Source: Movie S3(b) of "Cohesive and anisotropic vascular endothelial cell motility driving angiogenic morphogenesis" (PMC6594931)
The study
The authors culture pieces of mouse aorta in collagen gel with VEGF. Endothelial cells form a sheet around the explant, and branches sprout from it. The authors track single cells in the branches and compare their movements with a mathematical model.

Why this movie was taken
On day 4 or 5 of culture, the explant and its endothelial sheet were cut away with a scalpel and replaced with fresh collagen gel, leaving branches without cells supplied from the sheet. Single fluorescence view, shown in grey: bright spots are nuclei stained live with SYTO-16, which the authors use to label endothelial nuclei. The yellow line marks the original boundary between sheet and branches. The paper does not say which side held the sheet; most branches in the first frame lie left of the line, so it was probably the right. The legend gives 4-6 h after excision, probably the start of filming. Images were taken every 3 or 5 min (which is not stated for this movie); 10x objective; no clock or scale bar.

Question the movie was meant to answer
How do the branches and their cells behave, on either side of the line, once the sheet is gone?

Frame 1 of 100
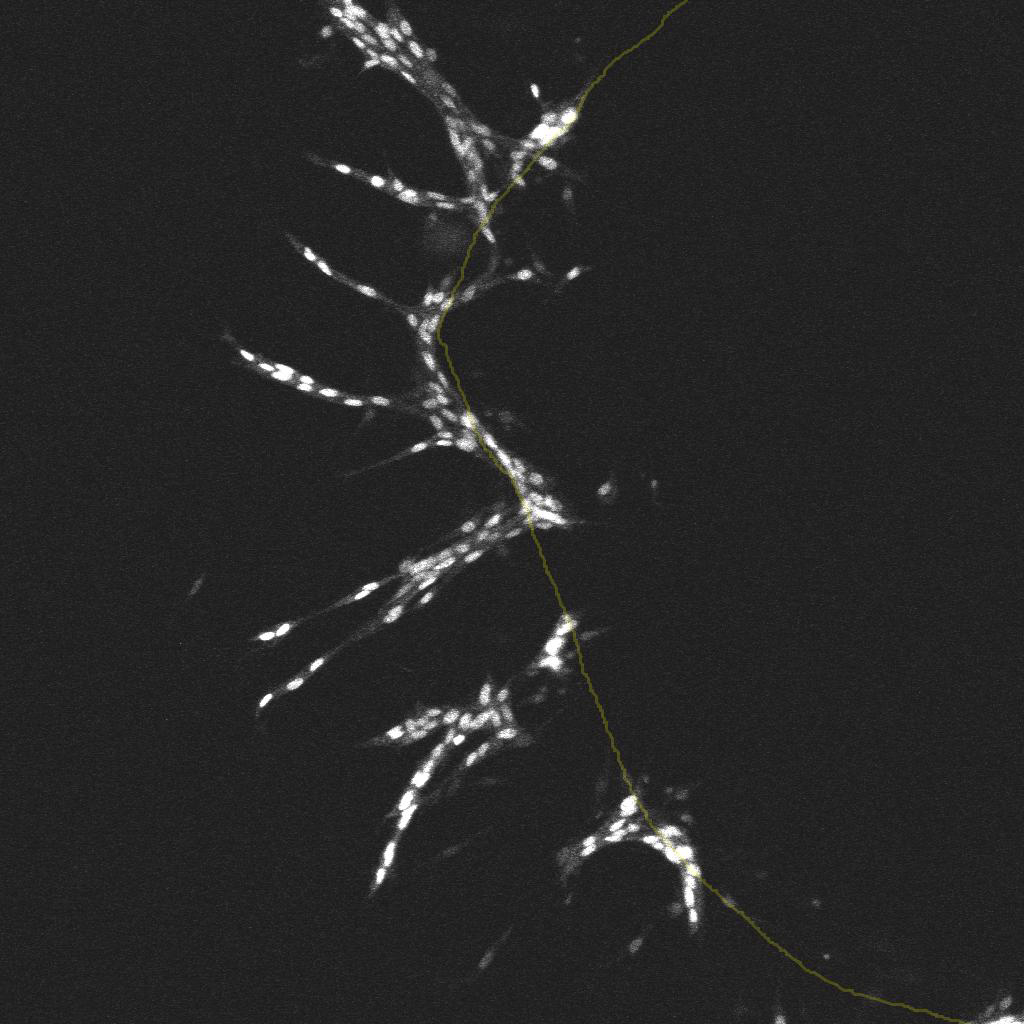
Endothelial cells have built multicellular branches through collagen, and the cut has left these without the sheet that fed them. In aortic ring culture generally, VEGF drives cells to protrude and migrate while holding on to their neighbours. Leading cells pull into the matrix, and followers lengthen the branch by migrating, dividing and exchanging places, with new cells entering from the sheet. This experiment removes that last source, so it asks whether the remaining cells can keep elongating a branch on their own, and whether cells at the cut end stay put, retreat or invade the fresh gel.

For now the branches look intact and polarised. Elongated nuclei lie along each branch axis, in single file toward the outer tips and several abreast nearer the base, so the bases still hold a reserve of cells. Faint processes, visible through weak cytoplasmic dye, taper ahead of the leading nuclei, as expected of migrating tip cells. Most cells are on the branch side, but some cell clusters and a thin chain already extend past the line into the presumed excised side. With several hours since surgery, these could be early invaders or cells left by the cut; one frame cannot tell. The scattered, dimmer isolated nuclei may be detached endothelial cells or other cell types from the explant.

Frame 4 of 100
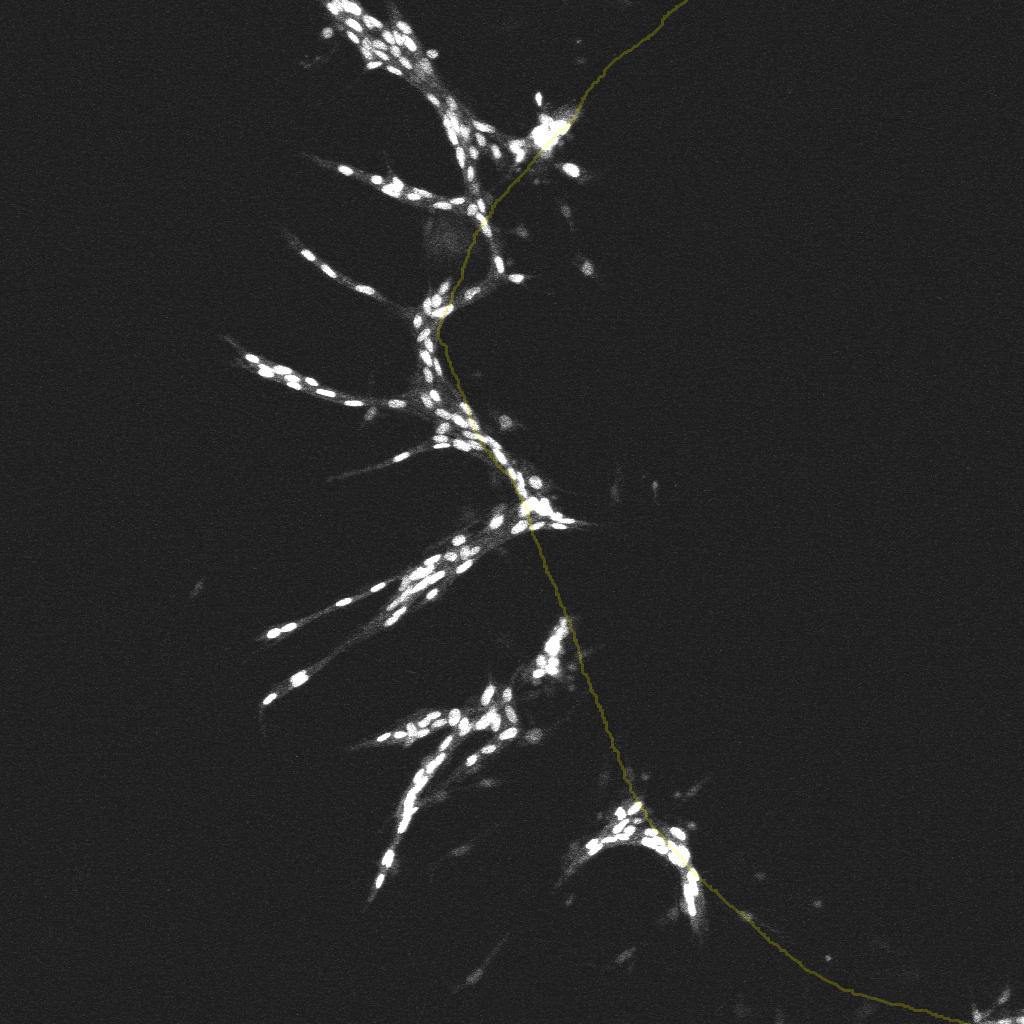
The cut ends are already motile, not passive stumps. At the thin bridge just past the line, endothelial cells appear to be using an existing process as a track: a nucleus follows it down from the upper branch until it reaches the chain from the neighbouring branch. The two were already joined by a faint strand, so cells are populating a connection, not forming it. Nearby, one bright cell moves steadily away from the compact boundary cluster into the presumed fresh gel. This favours early invasion over debris left by the cut, though only for these cells.

Outward growth is uneven. The short single-file sprout moves its leading nucleus outward behind a lengthening process, and one lower branch also advances, whereas most other tips hold position or slip back slightly. Nuclei along the shafts still change spacing, so followers probably keep moving even where the tip does not. Nuclei look crisper, probably from dye uptake or focus, so this is not evidence of division.

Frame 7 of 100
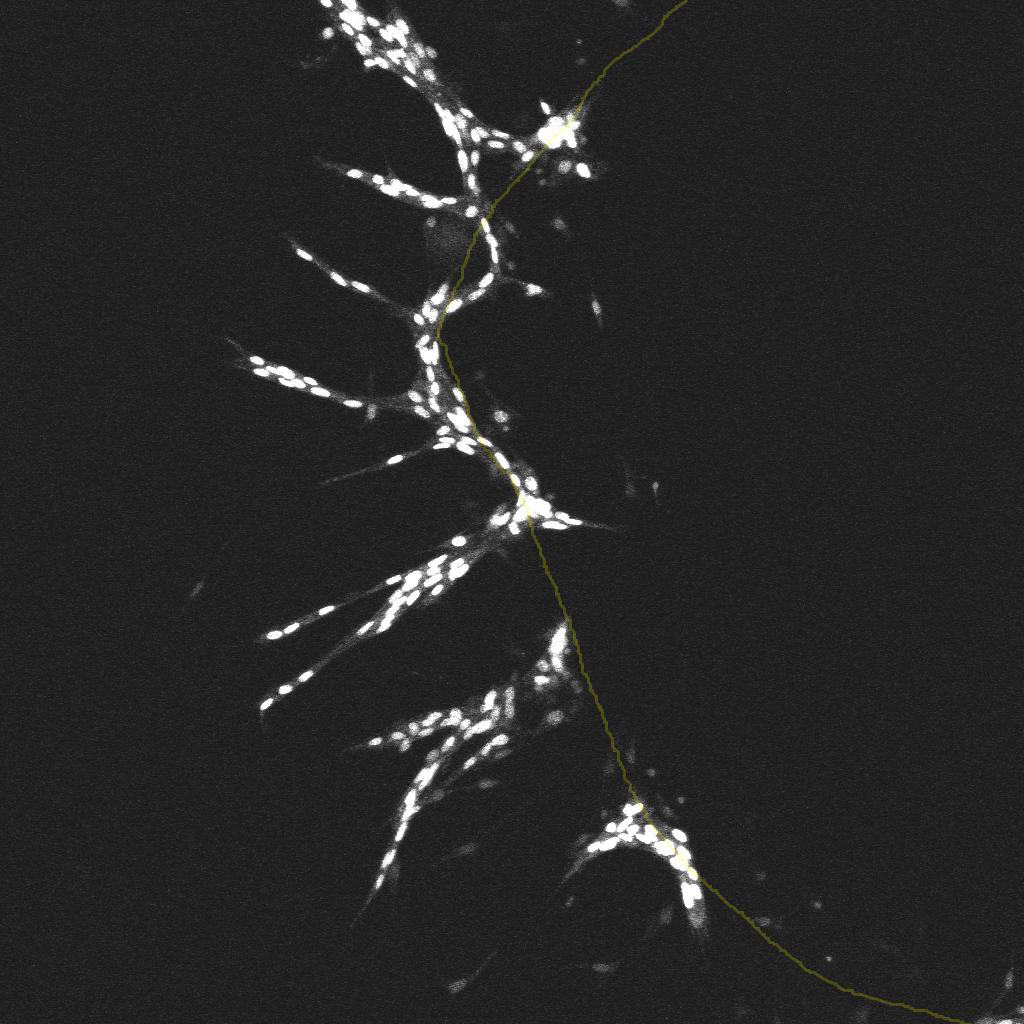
Endothelial cells now pass through the cut-edge bridge as a stream. The cell at its elbow rounds the corner toward the neighbouring branch, the cell ahead of it merges into that branch's base, and two elongated nuclei follow close behind. Another cell leaves the elbow the opposite way, into the presumed fresh gel, while still tethered by a thin process. The boundary spike also lengthens its process well ahead of its nuclei, strengthening the case for active invasion; losing the sheet probably freed an edge from which cells can lead.

On the branch side, cells move both ways. One basal nucleus drifts back into the trunk, leaving a nucleus-poor stretch, and the uppermost side branch retracts its tip. The short sprout still creeps outward, and the lowest long branch extends its process while its leading nucleus stays put.

In one long lower branch, two followers that had overlapped behind the leader draw apart again. Both were already separate nuclei in the first frame, so this is cells sliding together and apart along a shaft rather than a division.

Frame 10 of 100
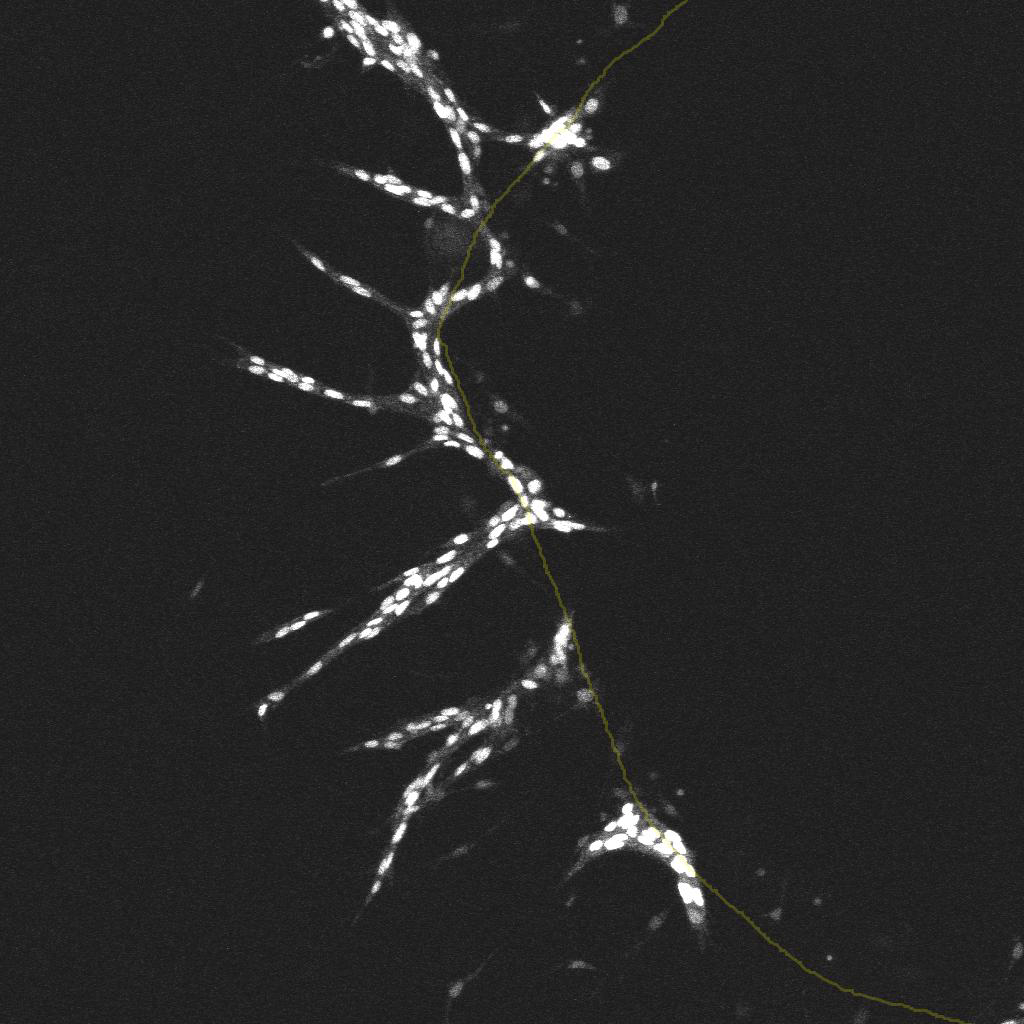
Tension is thinning connections in the cut network while its cells move. In the paired lower branches, the three leading cells of the upper arm nearly part from their shaft. The trailing cell moves outward to close up with the two in front, the leading nucleus drifts back slightly, and the link behind them fades to a barely detectable thread, leaving a compact chain of cells and a blunt stub. Probably too few followers entered that stretch, so the last junction has been drawn out into a fine tether; part of it could also have left focus.

Cells are also redistributing at the cut edge. The bridge's upper limb has emptied as its nuclei bunch at the elbow, so the stream is no longer being refilled from above. The strand feeding the upper boundary cluster has thinned to a near-single file as cells gather in the cluster, from which one bright cell moves further into the fresh gel.

Elsewhere the two upper side branches shorten steadily, the short sprout stalls, and the boundary spike pulls back slightly, so its earlier extension was not sustained.

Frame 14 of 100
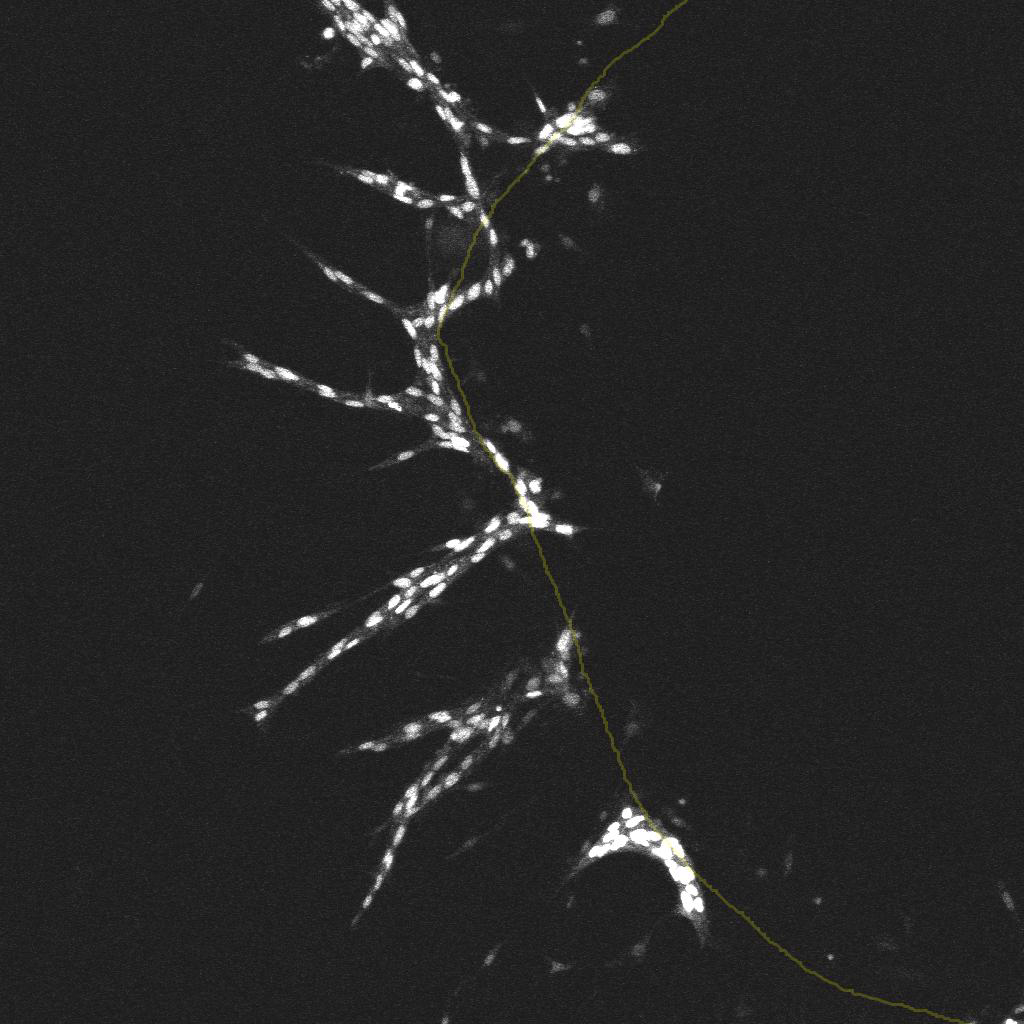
The upper boundary cluster is reorganising into a sprout: its leading cell has pushed further into the presumed fresh gel, and neighbours now line up behind it, linking it to the cluster. This suggests cut-edge cells can set up a leader-follower chain without the sheet. Such outgrowth is selective, as the boundary spike keeps shortening and the cell that left the bridge elbow turned back, touched it, and now sits just beyond it as a lobed body, perhaps dividing or dying.

On the bridge, slender nuclei re-enter the upper limb from above, so its emptying was only a pause. Beside it, a thin process now spans the two neighbouring branches.

Supply and tip advance remain loosely coupled. A basal cell fills the neck of the middle branch while its tip holds, the lowest long branch advances, and the short sprout retracts much of its process. The lower chain's tether to its shaft becomes plainly visible again, so the leading cells stayed attached through the stretch.

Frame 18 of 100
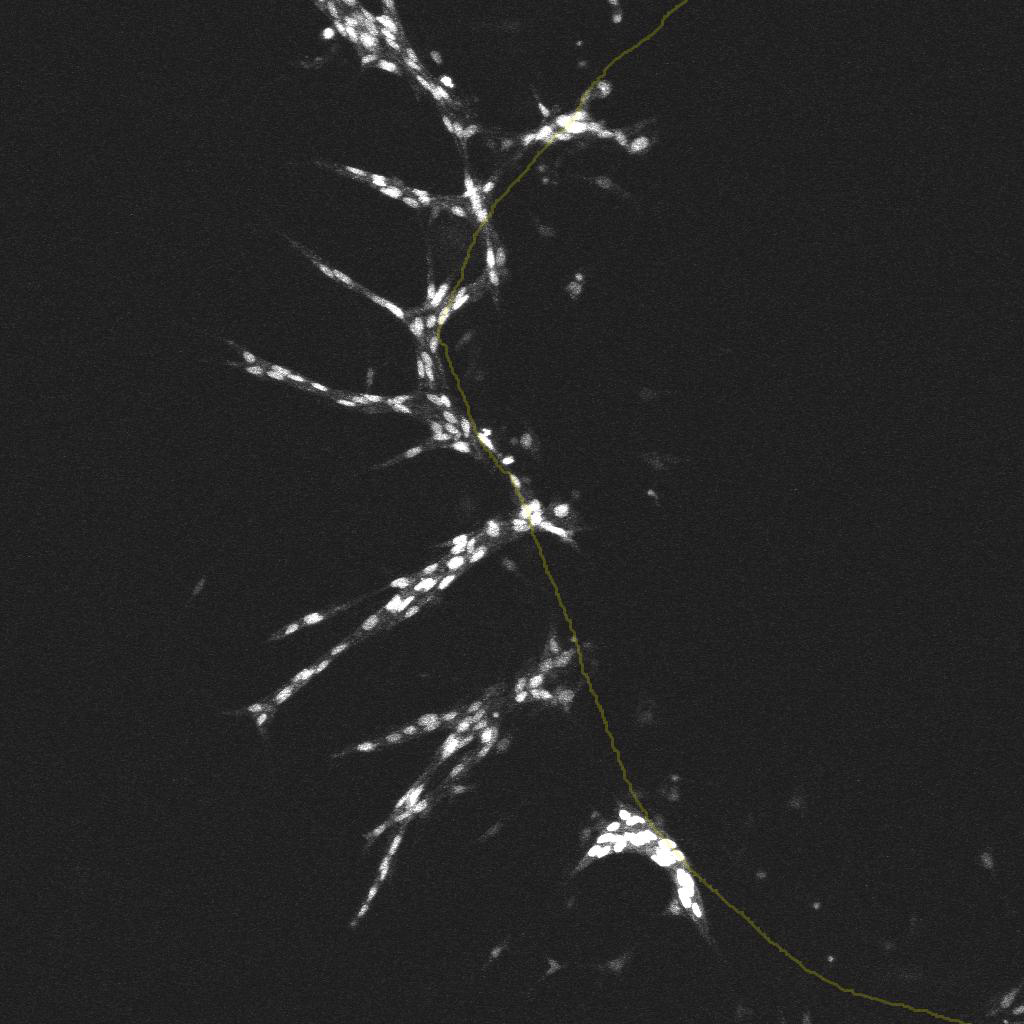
The bridge is now draining faster than it is refilled. Most cells in its lower limb have filed into the neighbouring branch's base, and the trunk strand that supplies it from above is down to a thread leading to the cells gathering at the first side branch. The followers left at the elbow now point straight past the old bend, with a process reaching into the presumed fresh gel. The lobed body has moved well away from them, so it is probably a detached, motile cell rather than one dying in place, though its broken-up outline leaves its health uncertain.

The cellular link along the cut edge is also failing: its long nuclei give way to small, bright, separated spots, suggesting condensation and cell death. Below it, one branch's cut end withdraws from the boundary as cells consolidate in its neck.

Branch-side growth continues locally. The uppermost side branch re-extends its process after one large bright nucleus in its shaft resolved into two compact parallel bars and then two daughter nuclei, a division, and a short side tip emerges from the lowest long branch.

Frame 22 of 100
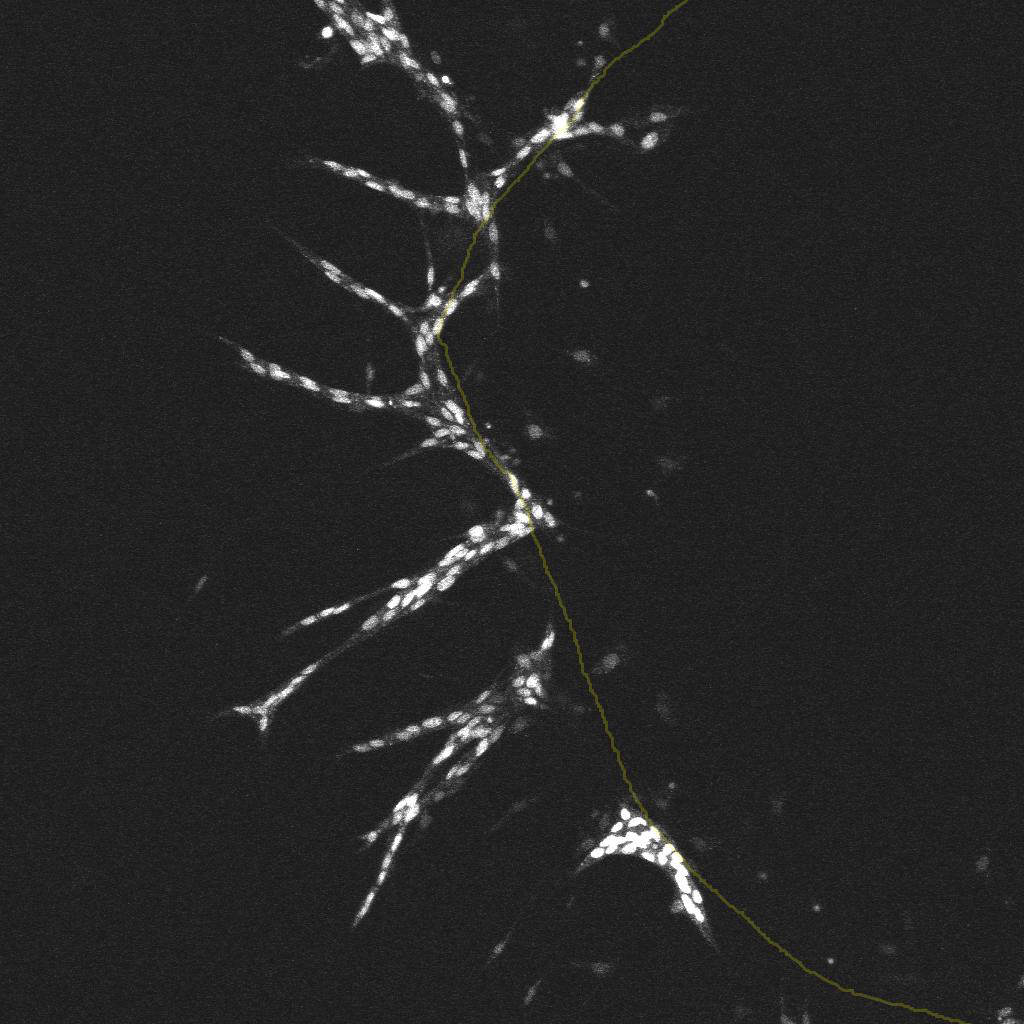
The detached network is redistributing its cells along existing links. A file of nuclei re-enters the strand from the upper trunk, while others line up along the faint strand joining the first side-branch junction to the upper boundary cluster. At the bridge elbow, a cell took the bend into the lower limb after all, despite the process still pointing beyond it. Beside it, a nucleus climbs the thin process between the two branches. Processes probably serve as tracks for later cells.

The cut-edge link did not fail as I suggested: its bright spots dwindle, consistent with a few cells dying, while elongated nuclei from the lower cut end refill part of it.

In fresh gel, an extra nucleus appears between the upper sprout's follower and its leader, which itself stays single, and moves ahead behind its own process. No condensed nucleus precedes it, so a follower sliding past the leader is likelier than a division. The lobed body separates into a stationary dot, probably debris, and a migrating cell.

The uppermost side branch advances with its leading nucleus. In the paired branches, the upper arm slips back while the lower tip forks ahead of a nucleus-poor stretch, so tip movement is not closely matched by supply.

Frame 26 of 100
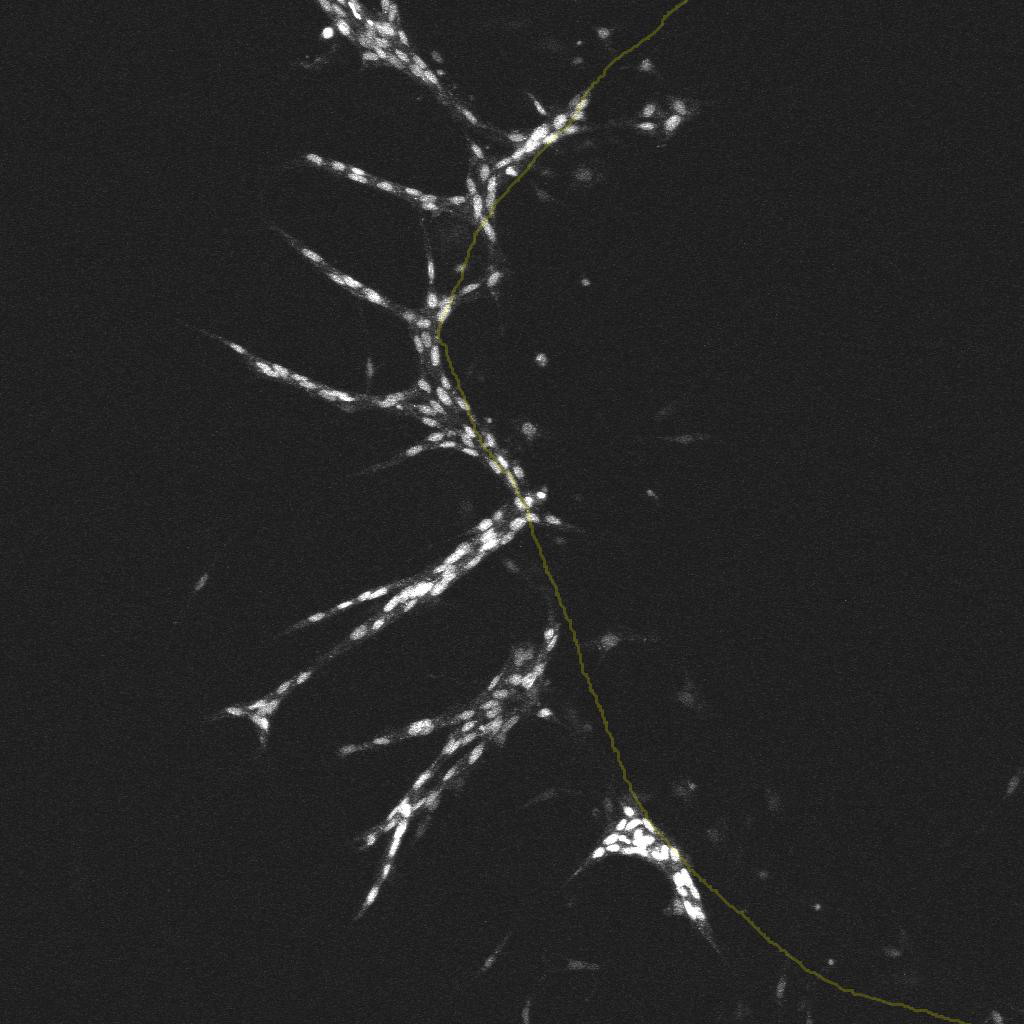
The upper network is being rewired, and its new sprout is outrunning its own supply. The leading cells move further into the presumed fresh gel, but the boundary cluster they came from spreads back toward the first side-branch junction as aligned, elongated nuclei, leaving only a thin, nucleus-poor thread behind the leaders. The trunk strand, meanwhile, makes a second contact directly with the cluster strand. Tension between the two may have drawn them together, giving cells a shortcut past the junction.

Elsewhere followers fill gaps. Nuclei enter the empty neck behind the forked lower tip, and a near-continuous file now spans the cut-edge link, so that link is repaired. At its lower end a cell extends a process into fresh gel, beside a bright spot that became two, either division or nuclear fragmentation.

Tips still vary. The third branch and the small sprout below it advance; the second branch's leading nucleus moves up into a stationary process; the uppermost branch loses its process as its leader reaches the end.

